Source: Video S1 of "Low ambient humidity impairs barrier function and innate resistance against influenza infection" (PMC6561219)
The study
The authors keep Mx1 congenic mice (C57BL/6 with a functional Mx1 allele) in chambers at low (10-20%) or normal (50%) relative humidity, at 20 °C, and examine their responses to influenza A virus and the state of their airways.

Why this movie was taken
It belongs to the mucociliary clearance assay. This mouse was kept at 10% humidity for 7 days; no infection is mentioned. The trachea was removed, cut open, mounted with the cilia facing the coverslip and covered with 0.2 µm crimson fluorescent beads in PBS. It was imaged within 5 min of excision by confocal microscopy at 100 frames per second, focused about 1 µm above the tissue surface. Grey spots should be beads; coloured circles and lines are probably the particle-tracking overlay, though the colours are not explained. Single panel; no clock or scale bar. Companion movies show a 50% humidity trachea and a dead-tissue control.

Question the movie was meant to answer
How do beads move just above the tracheal surface, in what directions and how fast?

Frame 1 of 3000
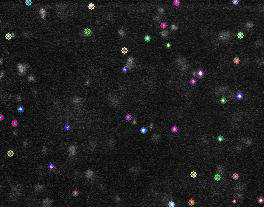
The beads lie just above the lining of a mouse trachea, where multiciliated cells normally propel fluid and mucus. In healthy airways, dynein motors bend each cilium many times a second in a stiff forward stroke and a curled recovery stroke. Because neighbouring cells share a planar polarity and coordinate their beats, these strokes add up to a steady current toward the larynx, carrying secreted mucus and trapped particles, including virus. That transport also depends on a hydrated layer around the cilia, which a week of breathing 10% humidity air could plausibly deplete, thickening the mucus or injuring the cells.

The beads test what drive remains: working cilia should carry them along shared paths, whereas in still fluid beads this small would only jitter by Brownian motion, and mucus could hold them in place. The PBS may partly rehydrate the surface, so the assay probably reports ciliary function more than the native mucus.

At this moment the beads are scattered singly or in small groups, without obvious strands or rafts of trapped particles. Sharp beads lie near the focal plane and blurred ones above or below it. The cells and cilia are unlabelled and unseen, and with markers but no trails yet, one frame cannot show whether the cilia are driving flow.

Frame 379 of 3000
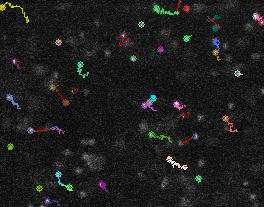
The fluid above this lining is drifting, though slowly enough that thermal motion still bends each bead's path. Over about 3.8 s the beads move on average toward one side of the field, on a course tilted roughly a third of a right angle sideways, at about 6% of the field's width per second. One bead followed for just over 3 s advances steadily that way, then turns more sideways. Independent Brownian motion would not give so many beads a common heading, so a current is carrying them. Their jagged, wandering tracks suggest that diffusion competes strongly with it, and most tracked beads are not held fast by mucus in this plane.

Surviving ciliary beating is the likeliest driver. In the companion movie of dead trachea, beads jitter just as much but show almost no net drift, which argues against simple settling of the PBS, although a leak or tissue movement peculiar to this mount cannot be excluded. Over the companion 50% humidity trachea they travel about three times faster, so pumping here is probably weak. Many tracks are brief, probably because beads leave the focal plane, and the straight segments may be tracker links rather than bursts of transport. The tissue's orientation is not shown, so the drift cannot be called larynx-ward.

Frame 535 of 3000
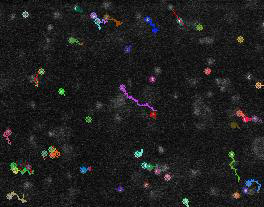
The same slow current persists over this 1.6 s. The bead near the centre that was heading obliquely has kept its course without stalling, turning somewhat more sideways, and neighbouring trails mostly lag on the same side. A strongly blurred bead or clump, well out of focus, also appears to drift that way at least as fast, so the flow probably extends beyond the imaged plane.

The central bead's advance does not fade, which argues weakly against a dying disturbance from mounting. Sustained ciliary pumping remains plausible, though steady leakage or tissue drift would also fit.

Other beads advance less or wander, one leaving a looping trail. Most marked beads have been replaced. In water, a 0.2 µm bead diffuses about a micrometre vertically in a quarter of a second, so this turnover suggests fluid close to watery, with little mucus gel trapping these beads. Some kinks, especially around the blurred clump, are probably tracking mislinks.

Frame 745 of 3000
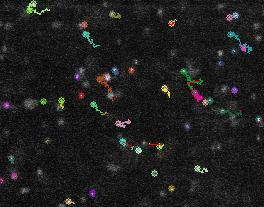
The slow current above the lining keeps its heading and average pace for another 2.1 s. The central bead continues obliquely at a nearly even pace for about 0.7 s before its track ends, so nothing in its path suggests the current is failing. Two newly tracked beads, one on each side of the field, later move the same way at comparable pace, as do most clear new trails. A common heading across the field, outlasting individual beads, fits a broad flow better than isolated ciliated cells each stirring the fluid around them.

That would suit weak, coordinated ciliary pumping, and bulk drift of the PBS is possible but less favoured by the dead-tissue comparison. Diffusion still makes paths jagged, and some beads gain little ground, which suggests weak transport. Abrupt straight segments, including one that jumps away from the current and back, are probably tracking mislinks rather than power strokes or beads snapping free of mucus.

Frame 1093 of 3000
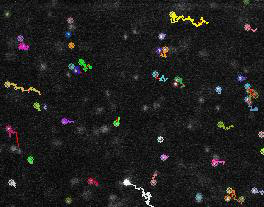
The lining remains under the same slow, broad current for another 3.5 s, and three beads in well-separated places show how unevenly each rides it. Over the last 1.2 s, the upper bead advances less and less, while the lower one first shifts mainly sideways and then moves briskly along the shared heading, and the one nearing the downstream edge also gains pace. Because slowing and quickening coincide, the pump as a whole is probably neither failing nor surging. Random thermal steps added to a steady drift would explain this, although patchy ciliary beating could also vary the flow locally.

The net headings still agree, which keeps weak, coordinated ciliary drive plausible, but its steadiness does not exclude PBS drift. Some briefly tracked beads make almost no headway or move across the current. That fits diffusion without requiring mucus capture, since new beads keep replacing them in the focal plane.

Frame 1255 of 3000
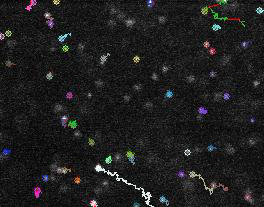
The shared current persists for another 1.6 s without clearly strengthening or failing, and the lower bead from the last interval gives its longest record. Its progress dwindles over the first 1.3 s to almost a pause, then it covers a long step along the same heading in the final quarter-second. While it lags, beads near the centre and upper edge still advance briskly the same way, so the delay is local to that bead rather than a stall of the whole flow. Thermal steps could explain it; brief drag from a mucus strand or uneven ciliary beating nearby is also possible, but less needed.

That bead is unusually bright and stays in focus while nearly all other marked beads are replaced. It may be a small clump, which would diffuse more slowly and trace the current better than single beads. Its sustained path confirms net transport but does not separate weak ciliary pumping from PBS drift.

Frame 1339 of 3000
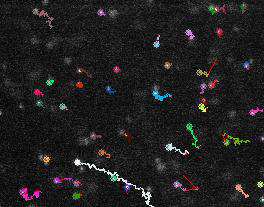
The shared current carries on at about the same slow pace for another 0.8 s, and two beads now give matching estimates of it. The long-tracked bright bead and a newly tracked pale bead further upstream cover nearly equal distances along the heading over the last 0.7 s. The bright bead almost stops early on and makes most of its progress in the last third, whereas the pale one advances early and slows. One drift with independent thermal steps would produce that.

The bright bead's pause lasts roughly 0.15 s. Mouse tracheal cilia usually beat around ten times a second or more, so the pause is unlikely to be a single recovery stroke. Another bead near the downstream edge advances, slips slightly back, then edges on, and one upstream travels mostly sideways. These wanderers resemble diffusion, although uneven local beating could add to it. These paths do not reveal the driver, but the near-absence of drift over dead tissue makes weak ciliary pumping likelier than passive PBS drift.

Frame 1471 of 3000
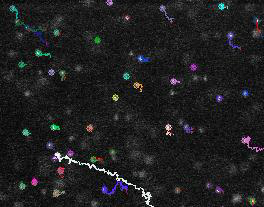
The lining stays under the same slow current for another 1.3 s, with no sign of it surging or failing. The long-tracked bright bead advances almost evenly for about 0.9 s, then gains less ground. A bead nearer the upstream side barely progresses at first, sweeps through a shallow curve and then pauses, yet ends with a similar net advance. Other beads near the downstream side still move along the heading in the last quarter-second, so these late slowdowns do not mark a general stall.

Two neighbouring beads over the downstream region are more informative: for 0.66 s one covers roughly twice the distance of the other. Side by side, they probably feel much the same flow, so independent thermal steps explain the difference more simply than patchy ciliary beating, although unequal height above the cilia could contribute. Without a visible beat or a known tissue axis, ciliary pumping remains the likelier driver rather than a proven one.

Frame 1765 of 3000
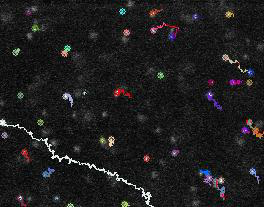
The current persists for another 2.9 s, and the long-tracked bright bead rides it to the downstream side of the field. For the first 1.5 s the bead gains little ground and mostly slips sideways, then over the next 1.5 s it advances more than twice as far, chiefly along the shared heading. The whole flow is probably not surging: a bead in the upper downstream region makes a brisk advance while the bright one lags, and two on the upstream side progress only modestly during its final second.

These slow and fast spells outlast a single ciliary beat many times over. Part of the sideways slip belongs to the current itself, which runs obliquely, and thermal steps can account for the rest. A better-driven patch of lining, or a height where flow is faster, is possible but less needed, because the average flow is much the same across the field. The long transit strengthens the case for net transport, and ciliary pumping is its likeliest cause.

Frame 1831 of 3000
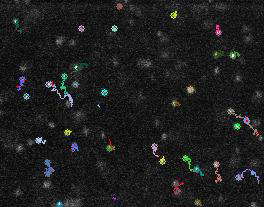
The lining stays under the same slow current for another 0.7 s, and the long-tracked bright bead lingers at the downstream border for about 0.4 s before it is lost. Another bead near the upstream side then advances steadily and obliquely, so the loss probably marks the bead's exit rather than a failure of transport.

Two neighbouring beads in the downstream half gain sideways displacement at similar rates, but only one makes clear headway, mostly in a single quick step. Several well-separated beads share that sideways component, as expected of a current that runs obliquely across the field. Aligned cilia beating at an angle to the field could produce this, as could PBS drift.

Diffusion still blurs the pattern: one bead barely advances, and another curls to the opposite side. A trail near the upper edge doubles back abruptly, probably a mislink rather than reversed beating.

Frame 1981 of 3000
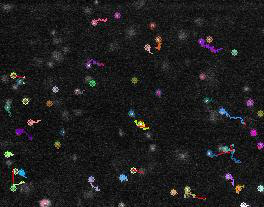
The same slow, oblique current persists over the lining for another 1.5 s, without a convincing change of pace. For the first half-second, a bead below the centre barely moves and a downstream neighbour edges along, yet another nearby advances briskly, so the lag looks individual.

Later, from about 1.0 to 1.25 s, at least four beads, including one far upstream, quicken together along the shared heading. Averaged over the thirty or so beads then tracked, the pace is about 8% of the field's width per second, against nearly 6% typically. Thermal steps alone shift the average of that many beads by such an amount now and then over a quarter-second, and the pace then falls back.

A tissue-wide surge from better-coordinated ciliated cells is therefore possible but not needed, and one downstream bead gains little during it. The long straight jumps are probably still mislinks.

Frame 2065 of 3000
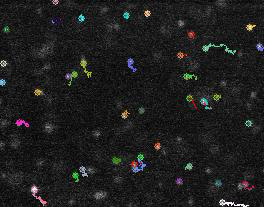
The slow oblique current still sweeps over the lining during this 0.84 s, and its beads keep falling out of step. About 0.3 s in, three beads near the upper edge almost stop advancing, yet one at the lower upstream edge keeps going. Later an upper upstream bead makes a long step, while the lower one advances less and a downstream bead jumps ahead and then slips back. Beads that lag and hurry out of step fit thermal steps added to steady drift better than a pump changing pace as a whole.

Direction varies too. The two upstream beads move mainly along the shared heading, whereas a bright bead near the lower downstream edge climbs at least as far sideways as it advances. Being bright, it may be a clump that diffuses less, but the other beads in that region travel, on average, in the shared direction within error. Chance is therefore a simpler reading than flow steered there by unevenly aligned ciliated cells.

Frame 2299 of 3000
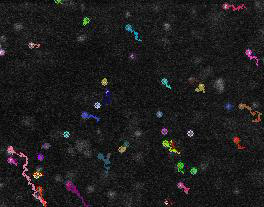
The slow current persists for another 2.3 s, while the bright bead on the lower downstream side strays from it. It stays in focus throughout and travels about one and a half times as far sideways as toward the downstream side. From about 1.2 to 1.6 s it moves almost purely sideways, and two other downstream beads do much the same, then it swings back with a quick advance.

A local bend above misaligned ciliated cells would explain this, but the remaining beads in that region keep, on average, close to the shared oblique direction over the same 2.3 s. One track straying this far is within what drift plus diffusion can give when many beads are followed, so chance is the simpler reading. Early on, two neighbouring downstream beads trace nearly parallel oblique paths, as a shared flow would make them.

Five scattered beads advance together during the bright bead's turn, but others moved as briskly before and after, so a tissue-wide surge is unconvincing. What persists is one broad current, probably weak ciliary pumping.

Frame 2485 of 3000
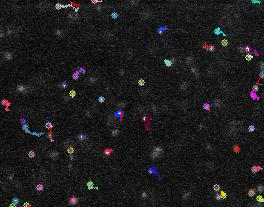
The slow current still carries beads over the lining for another 1.9 s at its usual average pace, although their progress looks uneven from moment to moment. From about 0.6 to 0.9 s, five beads spread from the upstream side to the downstream side, including two neighbours near the centre, advance at similar rates. In the last 0.3 s most tracked beads gain about half that or less, and one central bead scarcely moves almost where an earlier one travelled briskly. A fixed patch of failing ciliated cells would therefore explain the lull poorly. Mucus could have held that bead, or the drive may have weakened briefly, but an upper downstream bead still advances well, and with some thirty beads such quarter-second swings arise from thermal steps.

Direction scatters as well: in the lower downstream region, one bead first travels obliquely, then arches back toward the opposite side. That fits diffusion better than steady steering by misaligned cilia. Weak ciliary pumping remains the likeliest source of the mean flow.

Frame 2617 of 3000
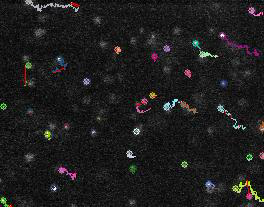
The lull in the last note was probably brief: the slow oblique current carries on for another 1.3 s. A bead below the centre barely moves for the first 0.2 s, then advances unevenly along the heading, so it was not permanently held by mucus.

Two long-tracked beads fall out of step again. The one at the upper downstream edge advances steadily for about 0.65 s, nearly stalls for 0.4 s, then moves on; the bright one in the upper upstream region covers almost twice as much ground in the second half. Two close neighbours right of centre both gain ground while veering to opposite sides, and the long-tracked bead in the lower upstream corner climbs sideways, then arches back. A shared drift with independent thermal steps explains all this more simply than patchy or misaligned ciliary beating.

What persists is therefore the mean drift. Weak ciliary pumping could supply it, but so could PBS movement.

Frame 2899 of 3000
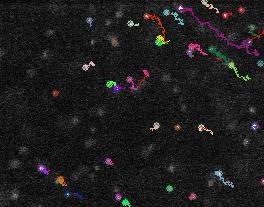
The slow oblique current persists for another 2.8 s, and the bright bead in the upper upstream region gives its steadiest record: it advances in every successive half-second, with the largest gain less than twice the smallest, while shifting sideways until it levels off at the end.

Other beads scatter around this drift. A bead near the centre sweeps ahead along a curve, then stops and slips slightly back while the bright one keeps going. In the last half-second, a lower upstream bead stalls as one near the upper edge advances about twice as far as the bright bead. Cilia halting and restarting cell by cell could do this, but thermal steps suffice.

The drift per half-second is only somewhat larger than the beads' random spread, and such beads in water would spread about 1.5 µm, so the current is probably 4 to 5 µm per second. The beads spread just as fast over the companion dead trachea, so the same yardstick applies to the companion movies: about 15 µm per second at 50% humidity, and almost no drift over dead tissue. Particles over submerged, healthy mouse trachea have been measured near 39 µm per second [PMC2654158]. Impaired ciliary transport is therefore more plausible than passive PBS drift, though one movie of each kind cannot prove it.

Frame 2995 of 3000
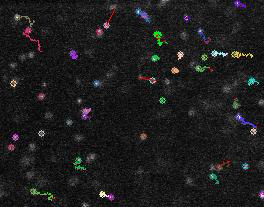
The slow current still runs at the end of the recording, 0.96 s later. In the last third of a second, one bead near the upper downstream corner and another in the lower downstream region advance clearly, so transport has not failed. A bead on the upstream side moves briskly, nearly pauses for about half a second, then moves on. Two neighbours above it travel almost straight along the heading while it goes obliquely, so direction still varies locally.

One bead in the upper central region gains little ground toward the downstream side, although a close neighbour moves away from it. It is not held in place: it shifts sideways during the first half-second and then hovers. Its shortfall is within what thermal steps give over a second, so mucus tethering, or slower fluid close to the cilia, is possible but not needed.

Overall, the lining lies under a persistent but weak, noisy current. That fits ciliary pumping impaired by dry air, since flow at 50% humidity is about three times faster and dead tissue shows almost none. My estimate of 4 to 5 µm per second remains provisional because it assumes watery diffusion and there is no scale bar.

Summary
In a healthy trachea, multiciliated cells share a planar polarity and coordinate their dynein-driven strokes, moving fluid and trapped particles toward the larynx. Here the cilia are unseen, so beads just above the lining report only the fluid's motion. They start scattered (0 s), and by 3.8 s most clear trails share a heading. That slow, oblique current persists to about 30 s, with nearly the same average speed and direction throughout the field. The clearest tracer, a bright bead and probably a small clump, crosses nearly half the field's width between 10.9 and 17.6 s and is lost at the downstream edge by 18.3 s. Thermal motion roughens every path, and most other beads leave focus quickly, suggesting watery fluid with little trapping. Individual beads slow, hurry and swerve out of step, and the brisk moment near 19.5 s and the lull near 24.9 s are within chance. The system is therefore best described as weak, steady drift plus diffusion. Ciliary pumping is its likeliest driver, because beads over dead tissue diffuse equally but barely drift.

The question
Beads move together toward one side of the field, about 30° off its long axis, at an average of nearly 6% of the field's width per second (about 15 pixels per second), while individual paths wander. Frames 1093 and 1765 show this best through the bright bead, which covers about 7% of the width per second, and frame 2995 shows that transport continues at the end. If the beads diffuse as in water, the average is 4 to 5 µm per second; this is provisional, as there is no scale bar. In the companion movies beads travel about three times faster after 50% humidity and show almost no net drift over dead tissue. Dry air therefore probably weakened transport without abolishing it, although one movie of each kind cannot prove that. The larynx's direction is unmarked, so directed clearance is unproven.

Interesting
1. The flow is slow but orderly: its average direction is nearly the same across the field, and the scatter of one-second headings is what drift plus diffusion predicts. Dry air may therefore have reduced the drive, through slower beating or fewer active cells, more than it disturbed planar polarity. Confidence is low to moderate, with one mouse. Measuring beat frequency and basal-body orientation in the same tissue would test it.

2. The beads' steps over a twentieth of a second scatter no more than over dead tissue, so there is no sign that each ciliary stroke tosses them to and fro. They may ride above the ciliary tips, or cilia here may beat feebly. Confidence is low, since this sampling is coarse for a beat. Frequency analysis of every frame, with simultaneous imaging of the cilia, would test it.

3. The brightest beads stay in focus longest and spread about a third less than the rest, as small clumps would. They trace the current more faithfully, so tracks long enough to measure may favour clumps. Confidence is moderate. Comparing brightness, diffusion and speed across all tracks, using freshly dispersed beads, would test it.

